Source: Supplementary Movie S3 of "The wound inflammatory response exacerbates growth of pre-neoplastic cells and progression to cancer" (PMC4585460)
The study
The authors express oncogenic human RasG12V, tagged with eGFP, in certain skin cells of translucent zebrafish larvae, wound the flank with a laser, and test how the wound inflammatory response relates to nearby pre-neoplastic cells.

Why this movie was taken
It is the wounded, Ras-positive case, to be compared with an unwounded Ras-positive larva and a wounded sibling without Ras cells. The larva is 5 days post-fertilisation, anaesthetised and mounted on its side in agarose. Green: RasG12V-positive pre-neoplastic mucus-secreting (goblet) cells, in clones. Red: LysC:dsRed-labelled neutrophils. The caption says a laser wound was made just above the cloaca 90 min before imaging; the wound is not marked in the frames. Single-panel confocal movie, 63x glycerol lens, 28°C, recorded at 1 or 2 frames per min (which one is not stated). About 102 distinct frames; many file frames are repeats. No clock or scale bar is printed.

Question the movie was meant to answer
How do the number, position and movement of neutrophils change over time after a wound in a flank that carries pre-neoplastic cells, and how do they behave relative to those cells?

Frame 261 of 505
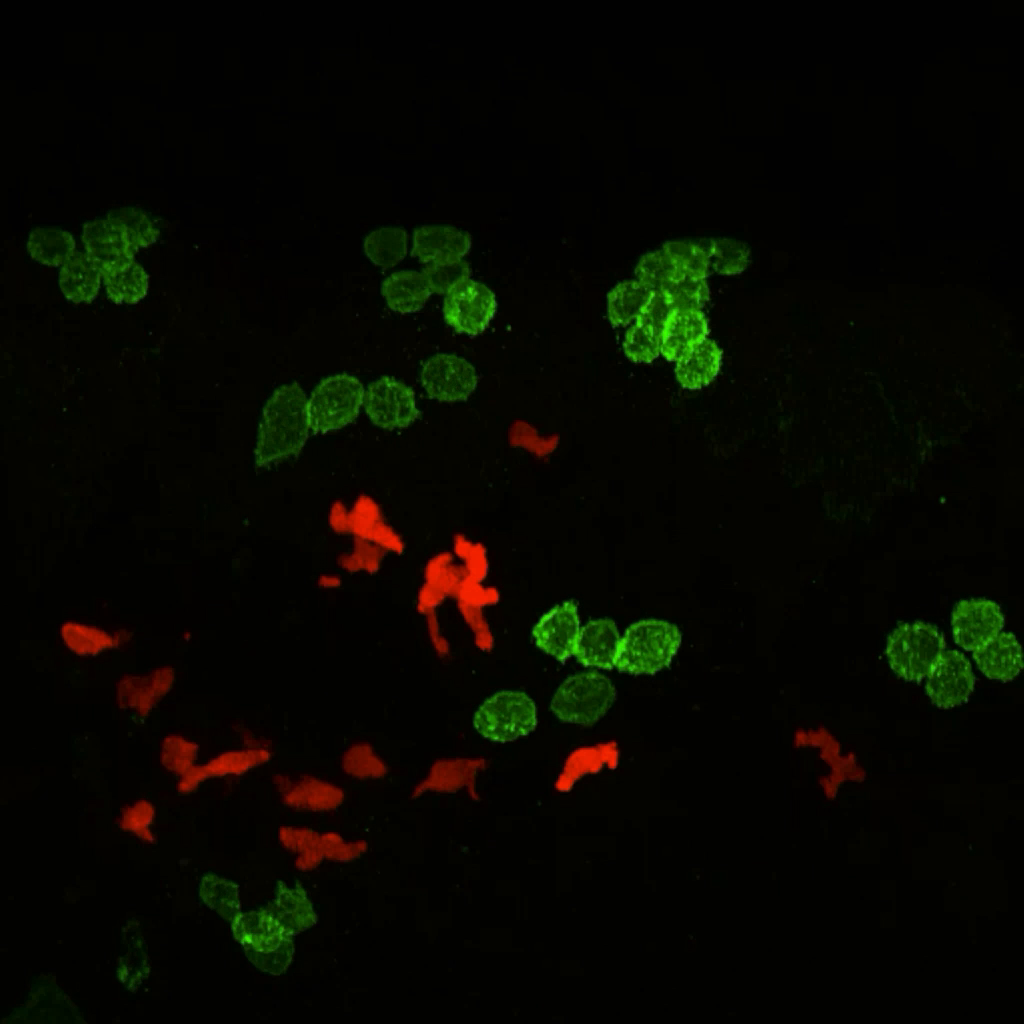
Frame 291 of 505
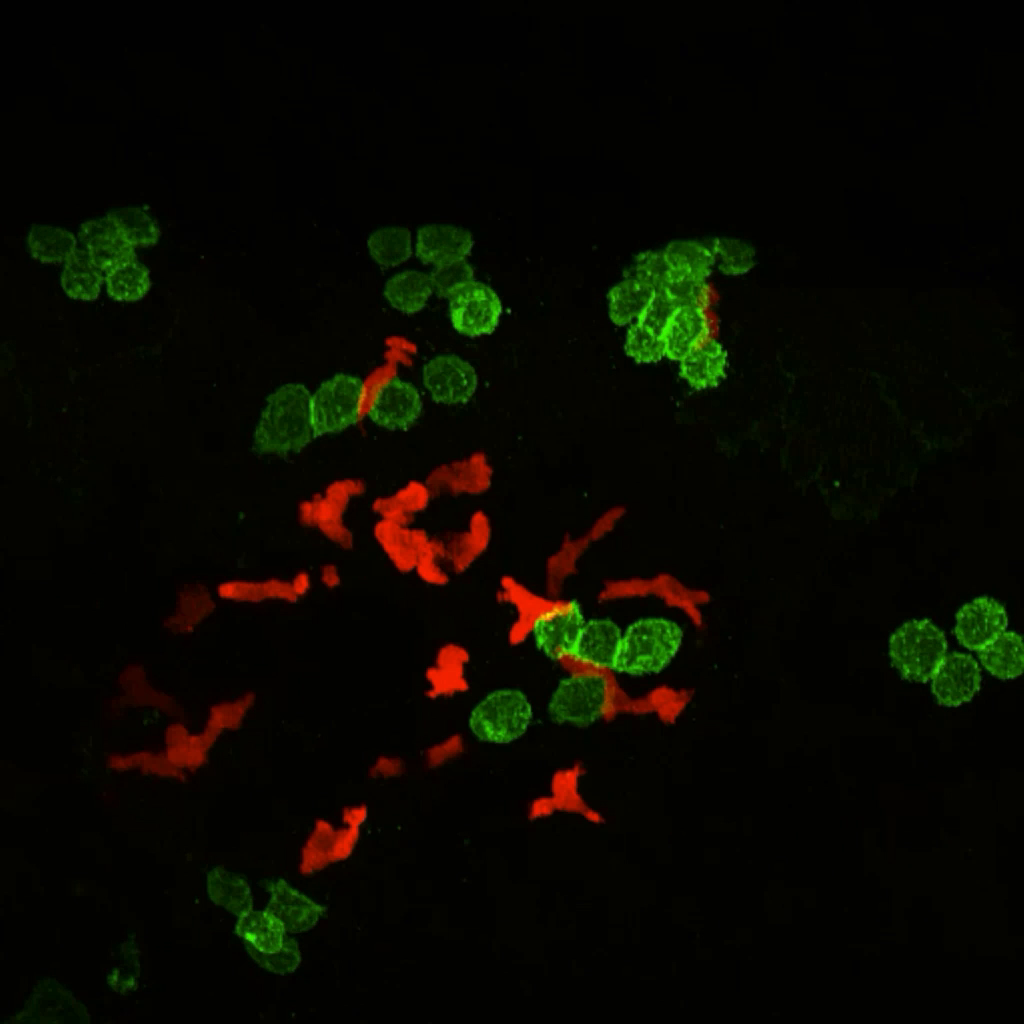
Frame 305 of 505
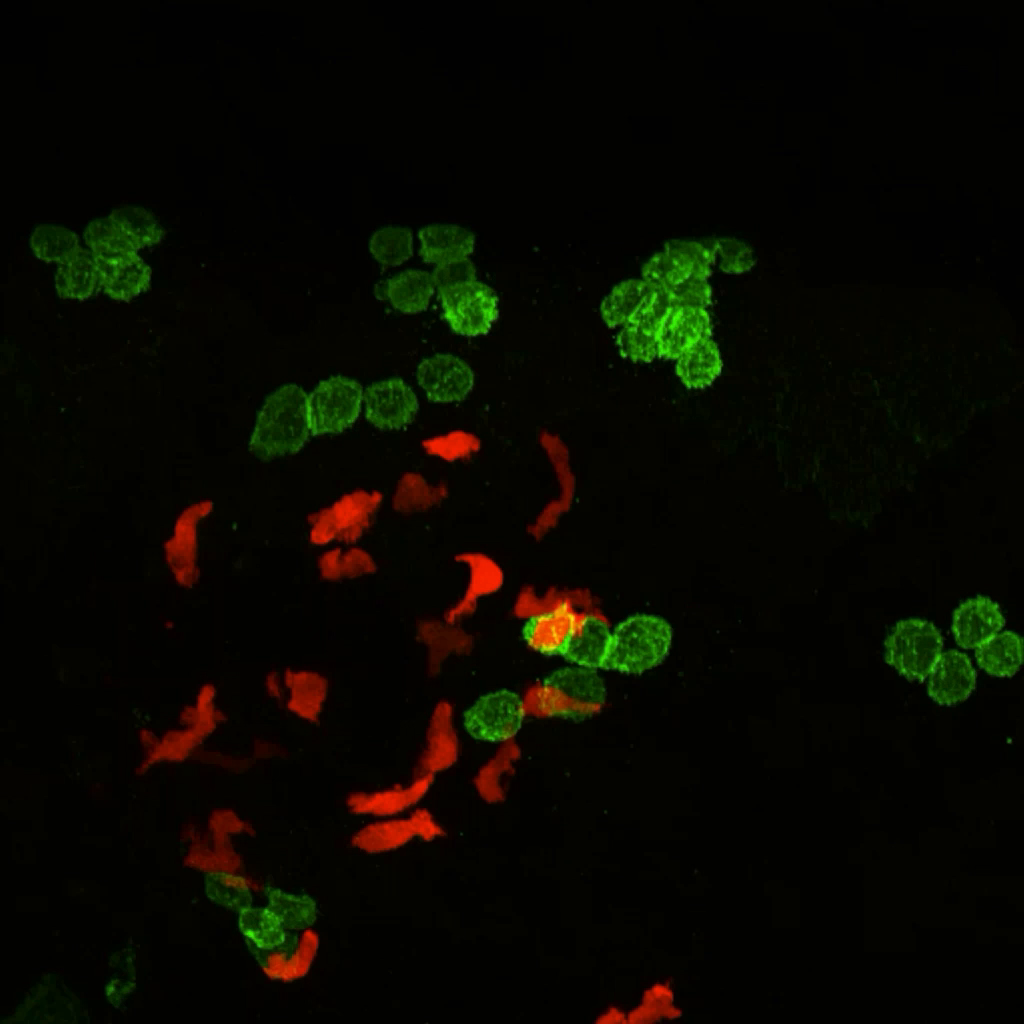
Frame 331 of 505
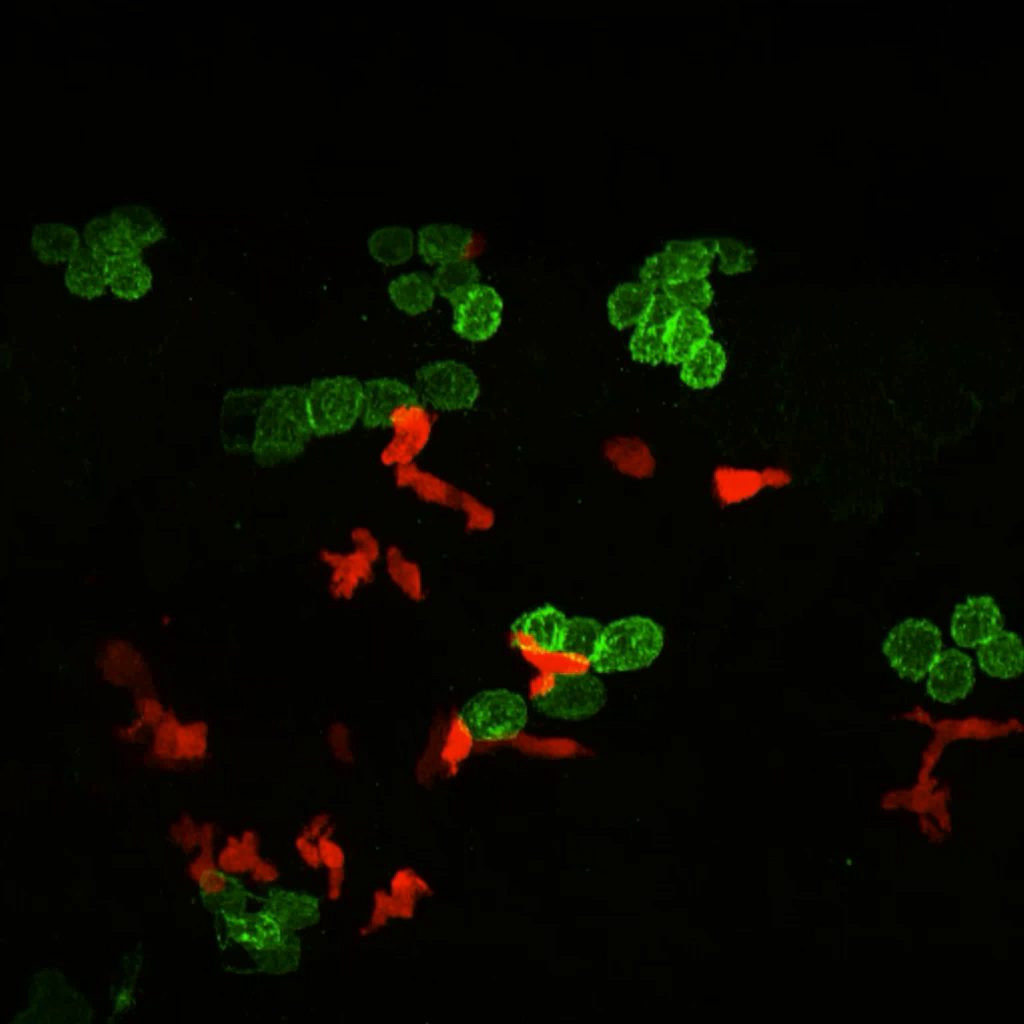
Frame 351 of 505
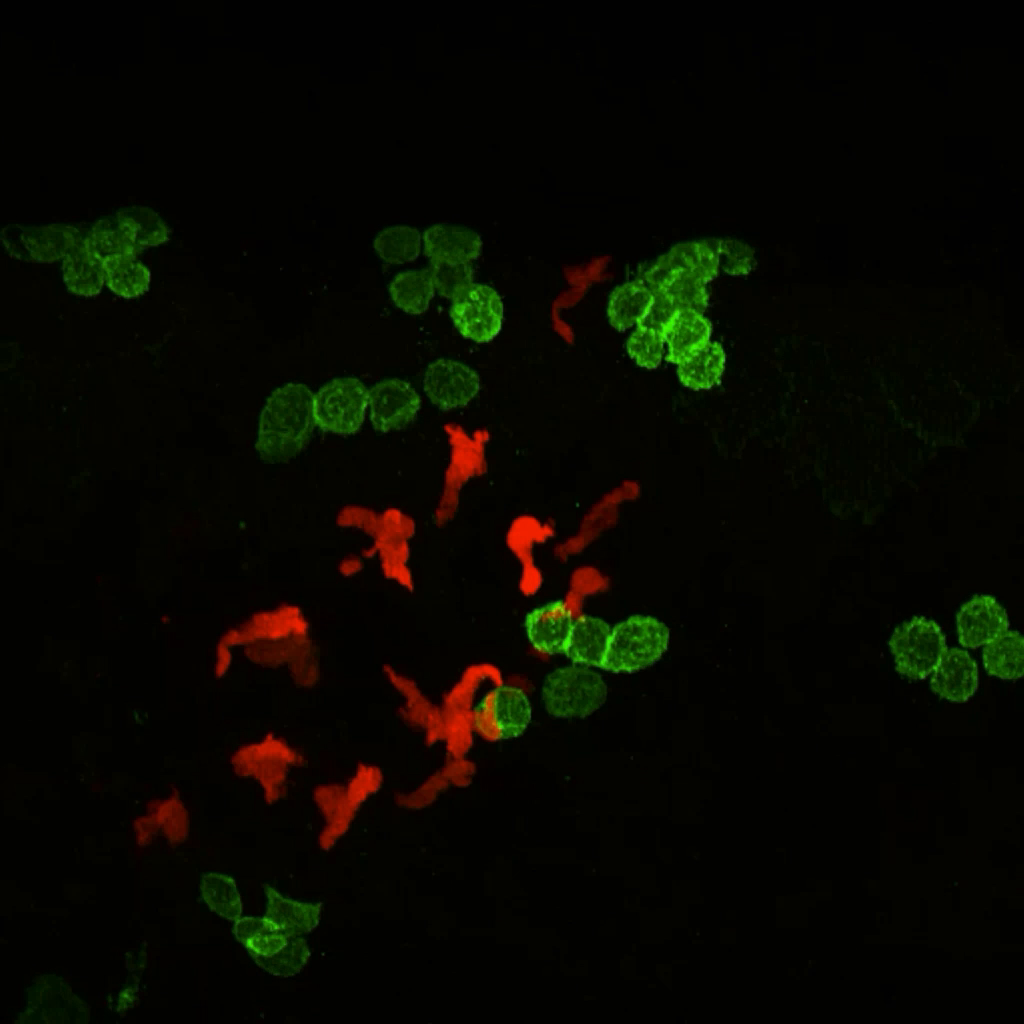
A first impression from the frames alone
The shed neutrophil body is not stationary: it drifts slowly toward the central clone and moves relative to the Ras cells. The notes say this body stays put. Compared across the close-ups, it shifts in a nearly steady way toward the central clone, while that clone's first upper goblet cell shifts much less. The relative displacement is roughly half a goblet cell width (my estimate from the sheets). Slow one-way motion does not fit a crawling neutrophil or a fragment fixed to the same layer as the goblet cells. Inference: an unlabelled macrophage may be carrying it, it may sit in a different layer sliding during wound repair, or neutrophils may be pushing it. Fragments shed by pioneer neutrophils are reported in swarms (PMC8298094), but their transport is not addressed in the background.

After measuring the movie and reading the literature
Neutrophil scrap drifts with skin, plus one jump
A tiny red scrap beside a fish skin wound does move, but about half or more of its sideways drift is shared by six of the seven marked skin clones, and the rest is mainly one short jump of unknown cause rather than steady carriage toward the Ras cells.

What is missing comes first: nothing in this movie shows what moved the body. There is no macrophage, nuclear or death label and no z-stack, and the one test of neutrophil pushing was null (step size against nearest-neutrophil distance, rho -0.20, p = 0.32, n = 27). This is one body in one larva.

A red body about 4.6 um across sits among neutrophils just inside the upper edge of the wound as drawn in Fig 2D. The first reader was right that it moves and nears the central Ras clone: the gap to the nearest upper goblet cell shrinks by 29 px, about half a goblet cell. The picture of steady one-way motion against the Ras cells is wrong.

The skin itself is deforming. Of 15 green markers, 10, in 6 of 7 clones, moved +15 to +27 px in x while the body moved +37.5. The central clone, chosen as reference, barely moved and is the exception. Outside u58-73 the body travels at the chain's speed. Between u67 and u73 it moves 5.1 px per frame against 0.39 for the chain, about 6 um beyond tissue motion. No marker moved more than 15 px in x in any six frames; the body moved about 31. After tissue correction its burst exceeds all 15 markers, but the lower-left edge clone comes close (22.8 against 25.7 px), and that clone's net residual (30.6 px) is larger than the body's (24 px). The burst is therefore the stronger evidence; the net excess alone is not.

A neutrophil lies over the body when it shifts up (u59-61) and just before the sideways burst (u64-66). That timing allows pushing, but shifts across hidden intervals are no larger than across visible ones. Macrophage carriage or a sliding layer remain possible.

In the wounded larva without Ras cells, two small round bodies drift about 103-113 and 60-70 px while a distant dim object moves about 25. Drift in that larva did not need Ras cells; no local skin marker there shows whether it was tissue motion. The unwounded larva gave two short detections that look like parts of larger cells, and the DPI larva none; both have few neutrophils.

The paper does not mention the body in what I read, and Figs 2, S1, S4 and S6 do not track it. It does report passive movement of clones toward closing wounds over days. Neutrophil fragments at zebrafish wounds are known (PMC8298094). What is left is a single unexplained jump: low interest. The practical lesson is that tracks in this movie should be corrected for skin deformation.

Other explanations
Unlabelled macrophage carrying it, about 15%. For: a burst of about 6 um in 5-6 frames. Against: then constant distance to the chain for over 20 frames, though a macrophage can sit still. Cannot be tested here.

A different tissue layer sliding without pushes, about 15%. For: clones shear against each other by about 25 px; edge clones show net residuals as large as the body's (19 and 31 px). Against: no marker moved more than 15 px in 6 frames, the body about 31.

A small dying or weakly motile cell moving itself, about 10%. For: shape changes and a burst. Against: long passive phases.

Several objects joined at occlusions, about 5% overall: low after u67, where the burst is in view, higher for u46-67. A dim object about 40 px lower at u44-45 cannot be linked to it.

Artefact: whole-field drift excluded, since clones move differently. A change of depth in the projection cannot be excluded. Scan jitter of a few px is present, with a transient 12 px excursion at u90.

Attraction toward Ras cells: not supported. Late drift is shared with the chain, and bodies also drift in the one Ras-free larva.

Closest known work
Nearest for the motion: PMC4585460 (source, opened): passive clone movement toward closing wounds, over days. Same kind of tissue motion; no small body, no jump.

Nearest for the object: PMC8298094 (opened, keyword passages): zebrafish swarming neutrophils release balloon-like structures and debris at wounds. Similar object, plausibly; passages returned no fragment transport, and in one event the debris loses fluorescence whereas this body does not fade.

PMC7721437 (opened, keyword passages): basal epidermal cells migrate after wounding and stop within 15-20 min; whole-larva drift is registered out. Same kind of motion, earlier phase, tailfin.

Seen only as search openings: PMC6746390 (conidia passed from neutrophils to macrophages), PMC1716176 (neutrophils as eaters of dead neutrophils, mouse lung), PMC6962235 (debris phagocytosis review).

Left as new: one unexplained jump of one body (n = 1), with no cause shown.

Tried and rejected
Steady directed drift: rejected by epoch slopes. Drift fully explained by local skin: not fully, but the net residual does not exceed all markers (lower-left clone larger). Neutrophil-distance correlation: null. Hidden-versus-visible interval comparison: no difference in favour of contact. Leave-one-out affine test: body's 6-frame burst above 15 of 15 markers, but only narrowly above the lower-left edge clone (25.7 vs 22.8 px in x), where the fit extrapolates; in raw x it is about twice the largest marker. Green speck as another layer marker: lost after about u80, layer unknown. Third dim S2 body: tracker jumped between objects. Origin from the dim trail at u44-45: cannot be linked. My earlier statement that S1 held no comparable detections was too strong: two short tracks exist, judged to be parts of larger cells.

